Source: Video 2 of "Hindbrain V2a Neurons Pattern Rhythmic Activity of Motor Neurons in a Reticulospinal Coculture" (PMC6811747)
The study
The authors sort two excitatory mouse neuron types, HB9+ spinal motor neurons and Chx10+ hindbrain neurons, grow them separately or together on astrocytes, and compare their spontaneous activity using electrode arrays, patch clamp and calcium imaging.

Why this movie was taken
To view HB9+ neurons cultured without Chx10+ neurons at single-cell resolution. The neurons were made from HB9:GFP mouse embryonic stem cells, sorted for GFP and grown on a layer of mouse cortical astrocytes; the matching figure panel gives 19 days in culture. No drug or stimulus is mentioned. Single grey-scale panel, widefield fluorescence, room temperature: brightness is the calcium dye Rhodamine3 (brighter when calcium rises), which is not specific to neurons. GFP is not shown. The two yellow boxes are the regions used to measure HB9+ neurons. Each pixel's minimum over the recording was subtracted and contrast adjusted. The clip covers 1–12 s of an 80 s recording, in 120 frames (about 0.1 s each, inferred). No scale bar or clock.

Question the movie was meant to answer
Does calcium change spontaneously in the HB9+ neurons, and how does its timing compare between the two outlined cells?

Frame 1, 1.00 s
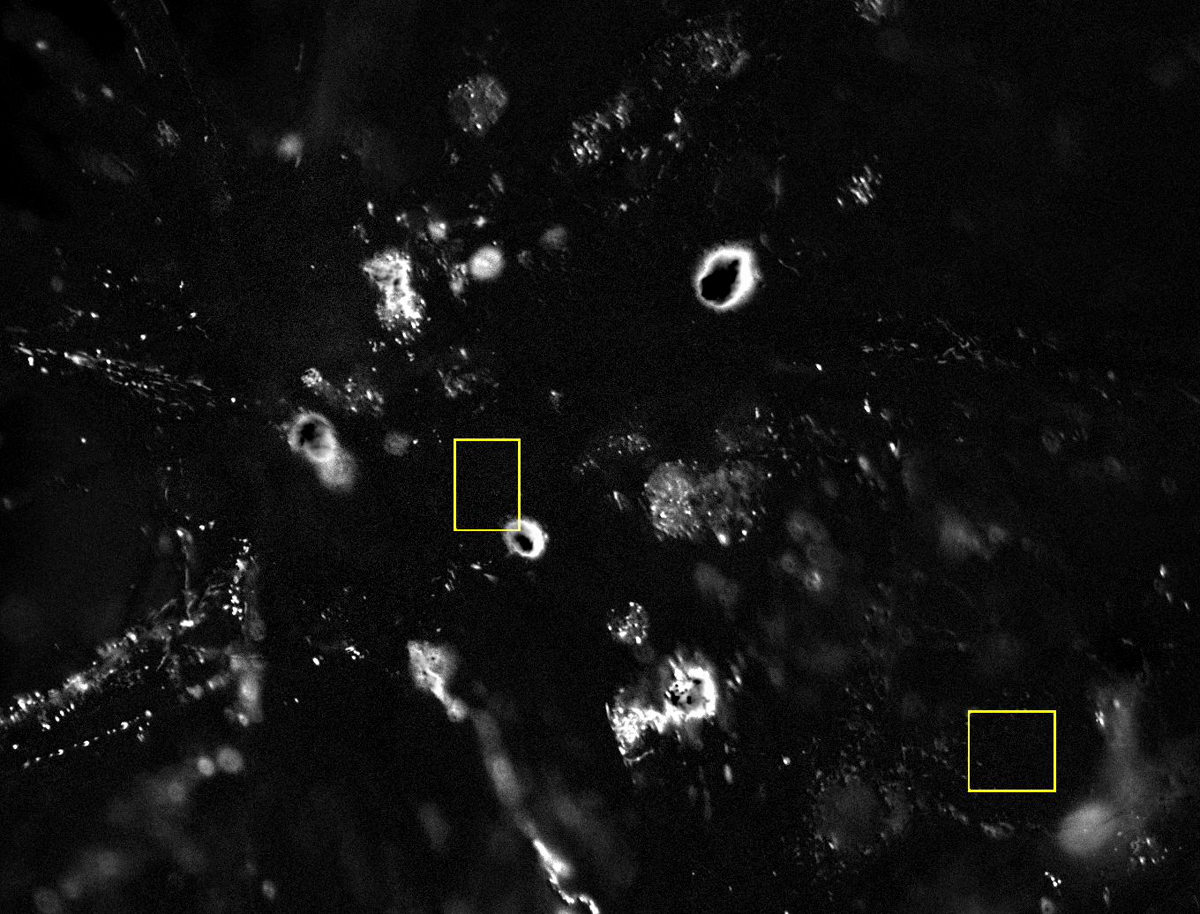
This culture pairs HB9+ spinal motor neurons, derived from stem cells and sorted for GFP, with a supporting layer of cortical astrocytes. After about 19 days, such neurons can normally fire action potentials and excite one another through synapses. Each burst of spikes opens voltage-gated calcium channels, so calcium in the soma jumps quickly and then falls over a second or more as pumps and exchangers clear it. Rhodamine3 brightens with that rise but loads astrocytes as well, so the signal alone cannot identify a cell as a neuron. With no stimulus mentioned, the test is whether the two outlined HB9+ neurons activate on their own, and whether they do so together, as shared synaptic drive would predict, or independently.

Both outlined neurons are now at or near their lowest calcium of the recording: their boxes are almost black, because each pixel's minimum has been subtracted, which hides resting cells. Elsewhere, grainy patches and rows of specks probably mark dye held in organelles such as mitochondria, possibly in astrocytes, while the bright rounded rings are perhaps dying cells or debris. Organelle movement, focus drift or bleaching could leave such signal after subtraction, so one frame cannot show that these structures are active.

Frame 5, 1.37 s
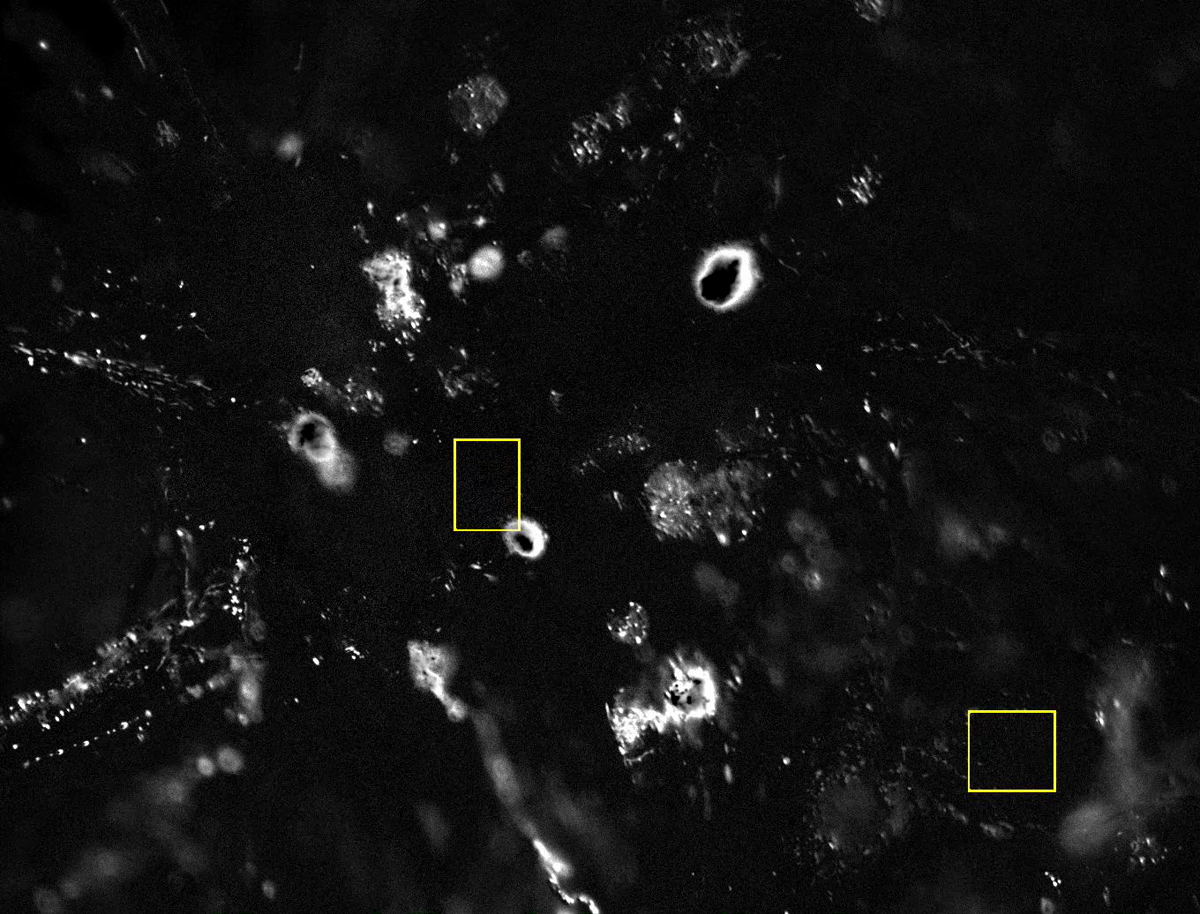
Both outlined HB9+ neurons stay quiet, their boxes still near the minimum, so neither has fired a burst large enough to detect. The calcium change is instead in an unoutlined elongated structure beside the right-hand neuron. Its rounded lower part dims steadily while its upper end brightens and spreads outward. Because one end falls as the other rises, bleaching or a uniform change in light cannot explain it, and a focus shift would probably have altered the neighbours too.

The pattern suggests calcium travelling along the cell, with the lower part already recovering. In astrocytes, such waves arise when IP3 releases calcium from the endoplasmic reticulum and that calcium triggers release further along, far more slowly than a spike spreads. This may therefore be an astrocyte, but the dye cannot confirm it, and overlapping cells with different timing would look similar. The rings and specks hold steady, which fits retained dye better than brief calcium transients.

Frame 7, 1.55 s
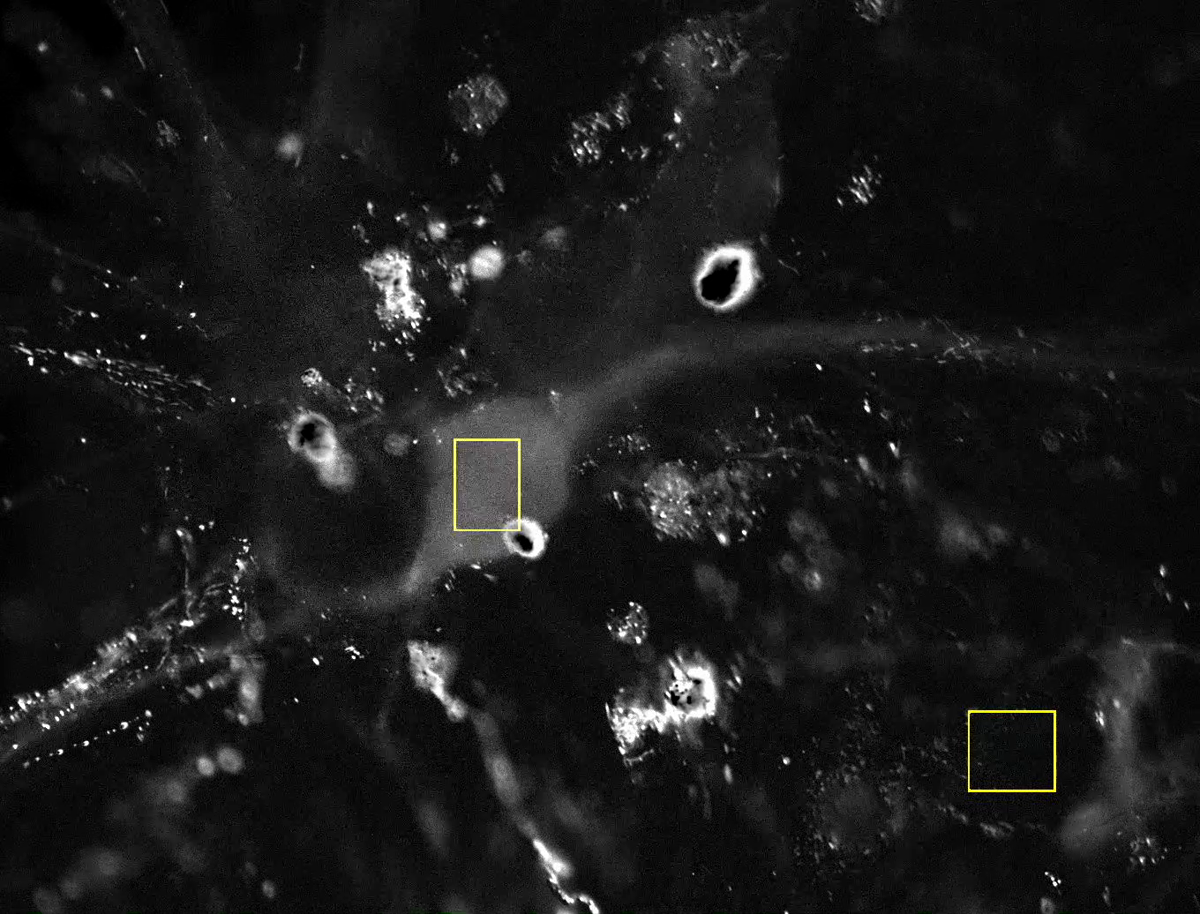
The left outlined HB9+ neuron has begun a calcium transient. With no stimulus mentioned, this looks like spontaneous activity, most likely a burst of action potentials opening voltage-gated calcium channels. Its soma emerges from near-black by 1.46 s and is brighter still at 1.55 s, so calcium is entering faster than the cell can clear it. The long processes leaving both ends light up with the soma, with no travelling front at this frame rate, as expected when spikes invade the whole cell rather than when a slow store-release wave creeps through it.

A broad cell above it and branching processes to its upper left also rise faintly, hinting at shared synaptic drive, though their identity is unknown. The right outlined neuron stays near its minimum, so it has not joined detectably: either the two are not coupled in this event or it lags. Some speck rows lie along the activated neuron's processes, so those are probably neuronal organelles rather than astrocytic ones, as I had suggested.

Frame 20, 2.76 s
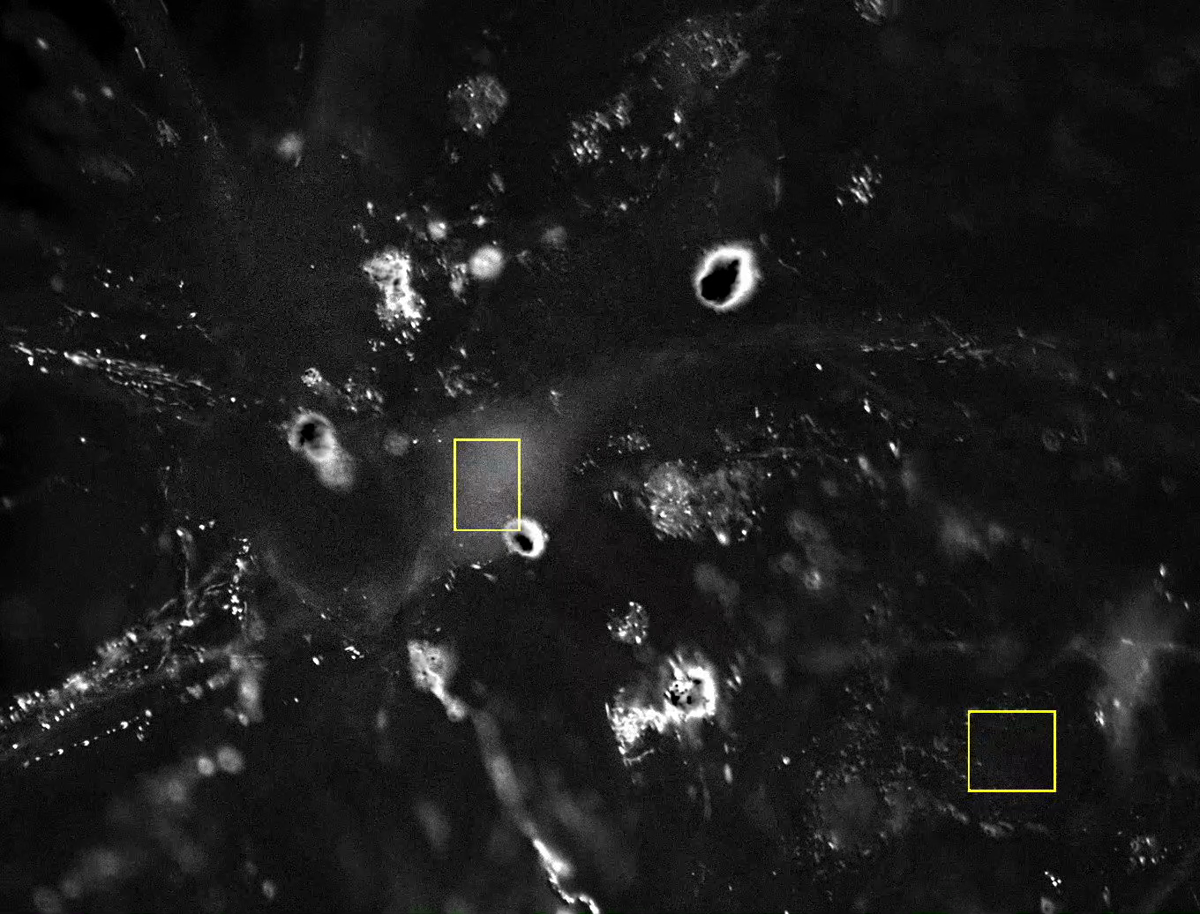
The left HB9+ neuron does not simply recover from its first burst: it fires again before the load is cleared. Its soma calcium falls by roughly a third by about 1.9 s, then jumps back to its earlier peak at 2.20 s, with a weaker rise near 2.48 s. The raised soma at 2.76 s is therefore the sum of closely spaced bursts, and the decay of one burst is shorter than the whole bright period. Between rises the processes and soma margin fade first, while the middle of the soma stays bright. At 1.65 s a rounded core still brightens as the margin around it already dims, as expected if calcium reaches a nucleus by diffusion, although the soma's greater thickness would also favour the core in widefield.

Just before the second burst, at 2.02 s, a separate set of fine processes crossing much of the field lights up within about two frames while the left soma is still falling. That speed suggests spikes in an unoutlined neuron, or several. The broad cell above rose with the first burst but keeps fading through the 2.20 s burst, so any shared drive between these cells is not constant.

The right outlined neuron shows no step at any of these events. Beside it, the elongated structure's lower end and middle lose signal while its upper end stays bright, which supports slow spread along a possible astrocyte.

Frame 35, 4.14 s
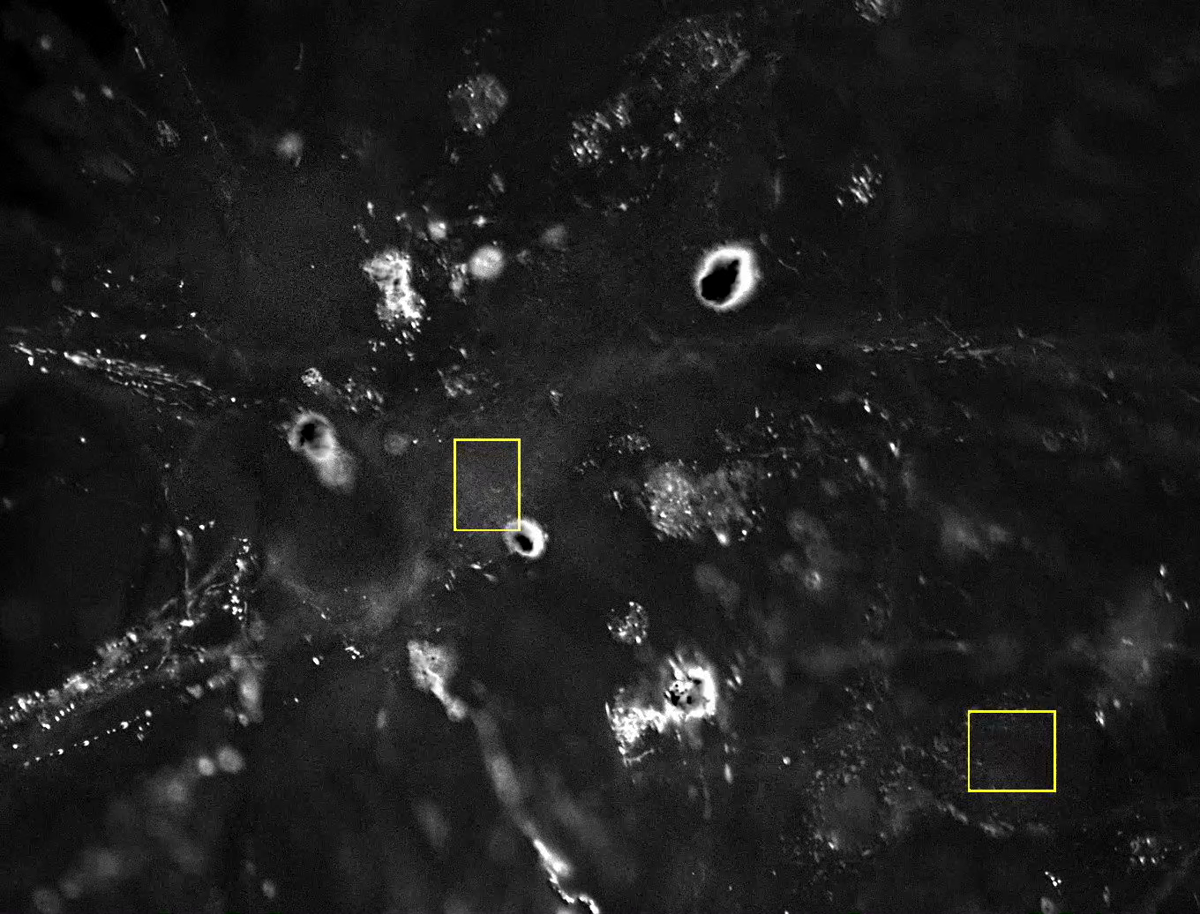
The left HB9+ neuron fires once more, at 3.13 s, and then clears its calcium over about a second. The rise comes in one frame, strongest in the soma margins and the processes at both ends, so it is a further burst rather than flicker. From 3.13 to 3.96 s the soma dims steadily, its centre last, as expected for a thick soma or a nucleus losing calcium by diffusion. The broad cell above rises separately at 3.31 s, about 0.2 s after the neuron, so it may be driven by it, by a common input, or by neither.

At 4.05 s a different element becomes active. The same widely branched fine processes seen at 2.02 s light up across the field within a frame, including strands that run along the left neuron's upper-right process and through its lower-left band, and they remain raised at 4.14 s. The left soma keeps falling, so this is probably firing in the neurites of an unoutlined neuron, or several, and not a burst of the left cell that shows first in thin cytoplasm.

The right outlined neuron shows no step at either event, only a slow creep upward. Beside it, the elongated structure's upper end now fades too, consistent with a slow transient ending in a possible astrocyte.

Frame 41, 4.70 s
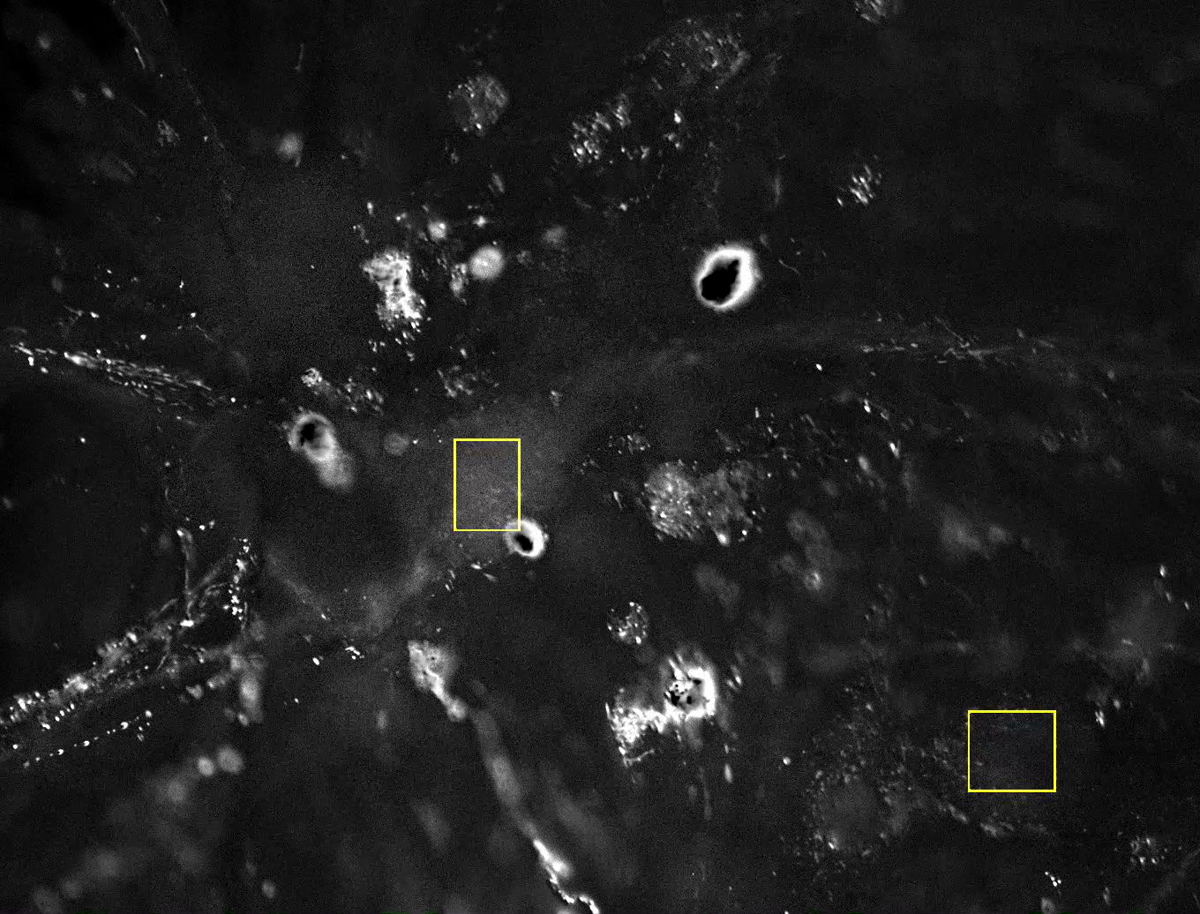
The left HB9+ neuron fires again, a strong burst after about 1.2 s without one. A small rise appears at 4.24 s and calcium then jumps through the soma and the processes at both ends by 4.33 s. A near-simultaneous rise across the cell again favours spikes opening voltage-gated channels, probably a brief burst, over slow store release. The fine processes that lit up at 4.05 s had done so about 0.3 s earlier and were already dimming, so they could belong to an input that helped trigger this burst, or the order could be chance.

Clearance then shows two compartments. The outer soma loses most of its rise by about 4.6 s, while a rounded core, the size and position of a nucleus, keeps about half of its own. Slower exchange with a nucleus would leave this pattern, and so would the greater path for diffusion from the centre of a thick soma. Calcium is still falling at 4.70 s.

The right outlined neuron shows no step, so another burst in its neighbour brings no detectable response, further evidence against tight synchrony.

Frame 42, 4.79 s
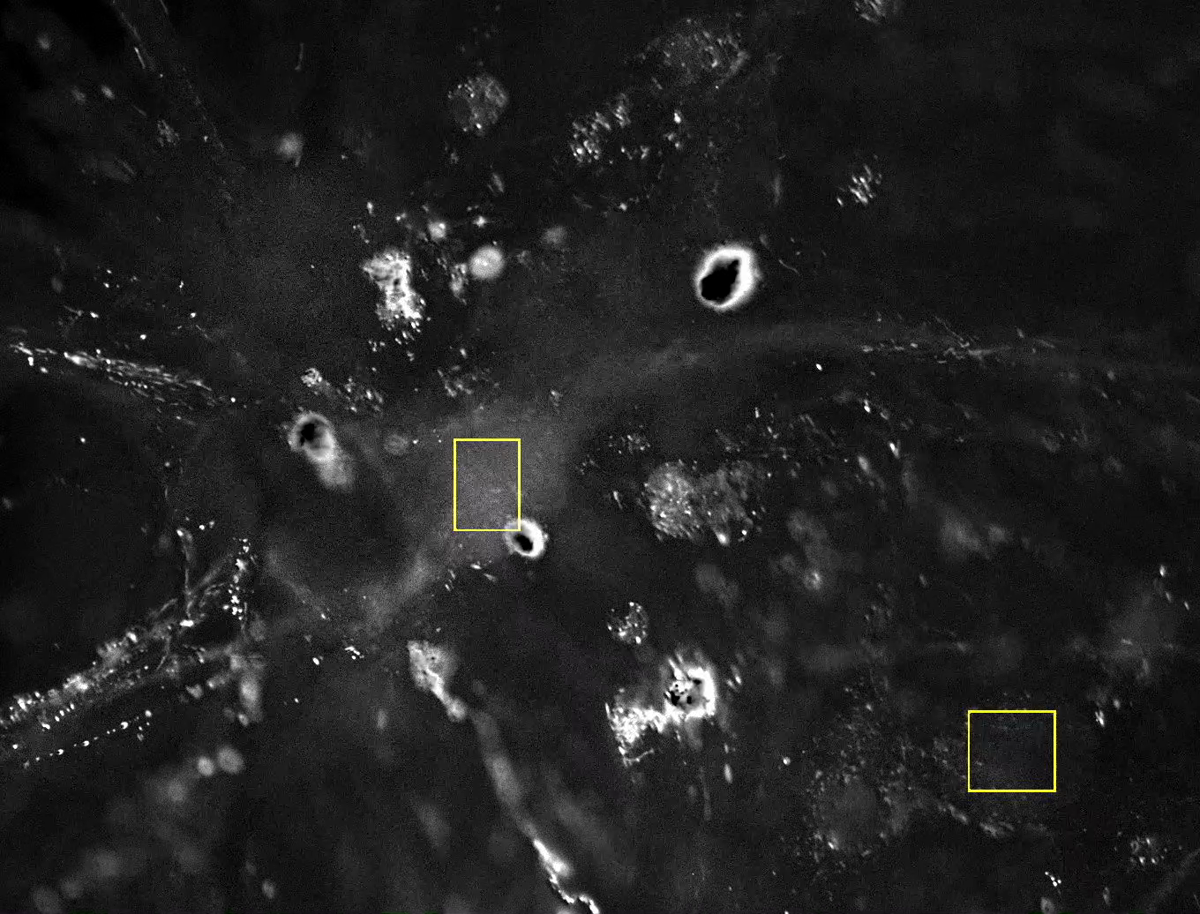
The left HB9+ neuron takes in calcium again before clearing the last load, probably because a further burst of spikes has opened its voltage-gated channels. Its soma was still falling at 4.70 s, so the whole rise falls within one frame: by 4.79 s the soma brightens out to its margins, and the processes at its upper right and lower left rise with it.

About 0.5 s separates this rise from the one at 4.33 s, against gaps of about 0.7 to 1.2 s between the earlier clear bursts, so the firing is frequent but irregular. At such short intervals calcium adds to what remains in the soma. Intrinsic excitability or clustered synaptic input could each produce this, and calcium alone cannot separate them. The broad cell above brightens in the same frame, as it did with the first burst but not with the one at 4.33 s. Some bursts may therefore be shared with that cell, while others are not.

The right outlined neuron shows no step, so this burst too passes without a detectable partner response. The absence of a step there argues against lamp flicker.

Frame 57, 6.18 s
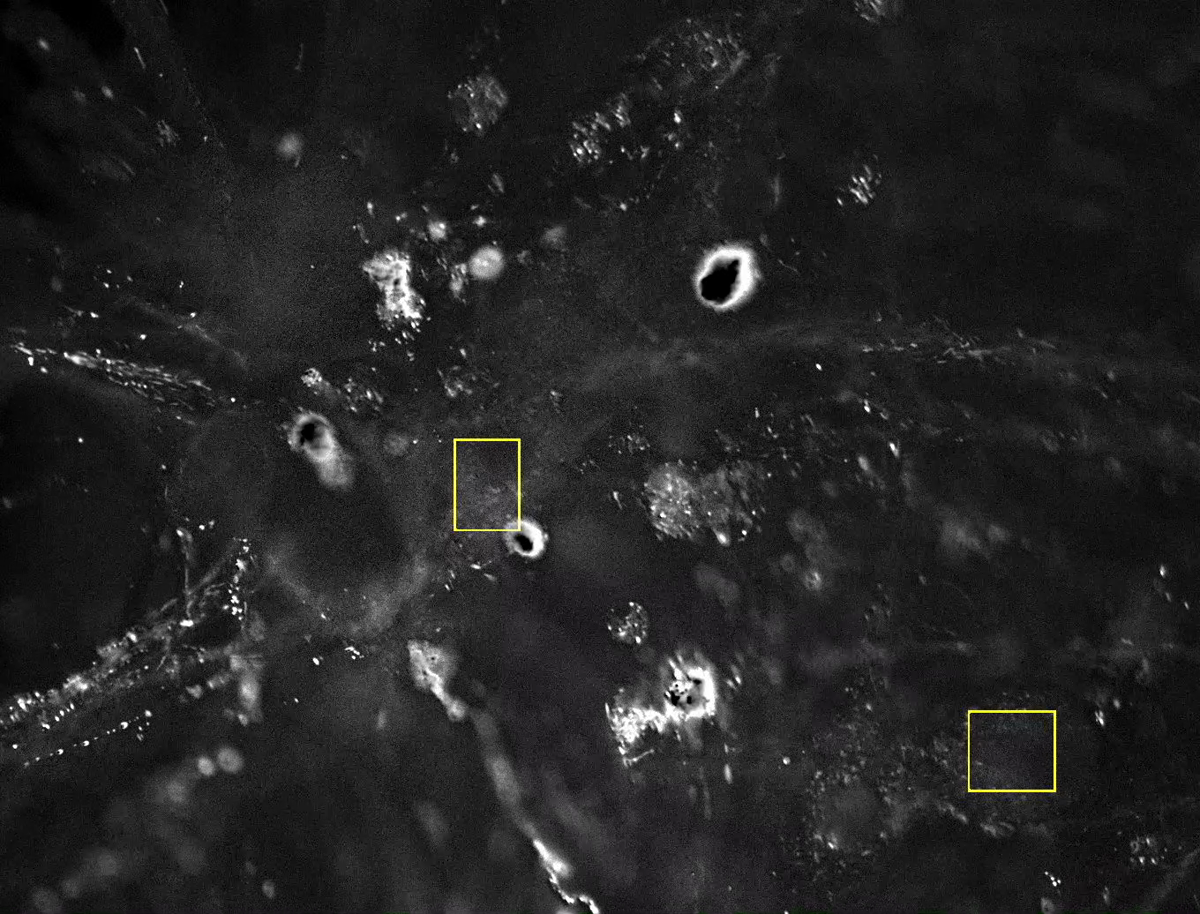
The left HB9+ neuron clears its latest load over about a second, and its soma levels off by 5.99 s at a baseline higher than at the start. Pumps and exchangers therefore keep pace with the closely spaced bursts once firing pauses.

Meanwhile other fine processes become active without it. At 4.97 to 5.07 s a long process running past the side of the left soma and beaded fibres beyond its upper-right process brighten together while the soma falls. At 6.18 s a second, widely branched set lights up across the field in one frame, in the same pattern as at 4.05 s, and again the left soma does not rise with it. The repeated pattern and the spread across the field within a frame suggest action potentials invading the neurites of unoutlined neurons. Some of these strands run through the lower-left band and beside the upper-right process, so part of both belongs to neighbouring cells rather than to this neuron. Their closeness would allow synaptic contact, but nothing here shows it.

The right outlined neuron brightens slowly and steadily, but it shows no step at either event, so no shared firing is evident.

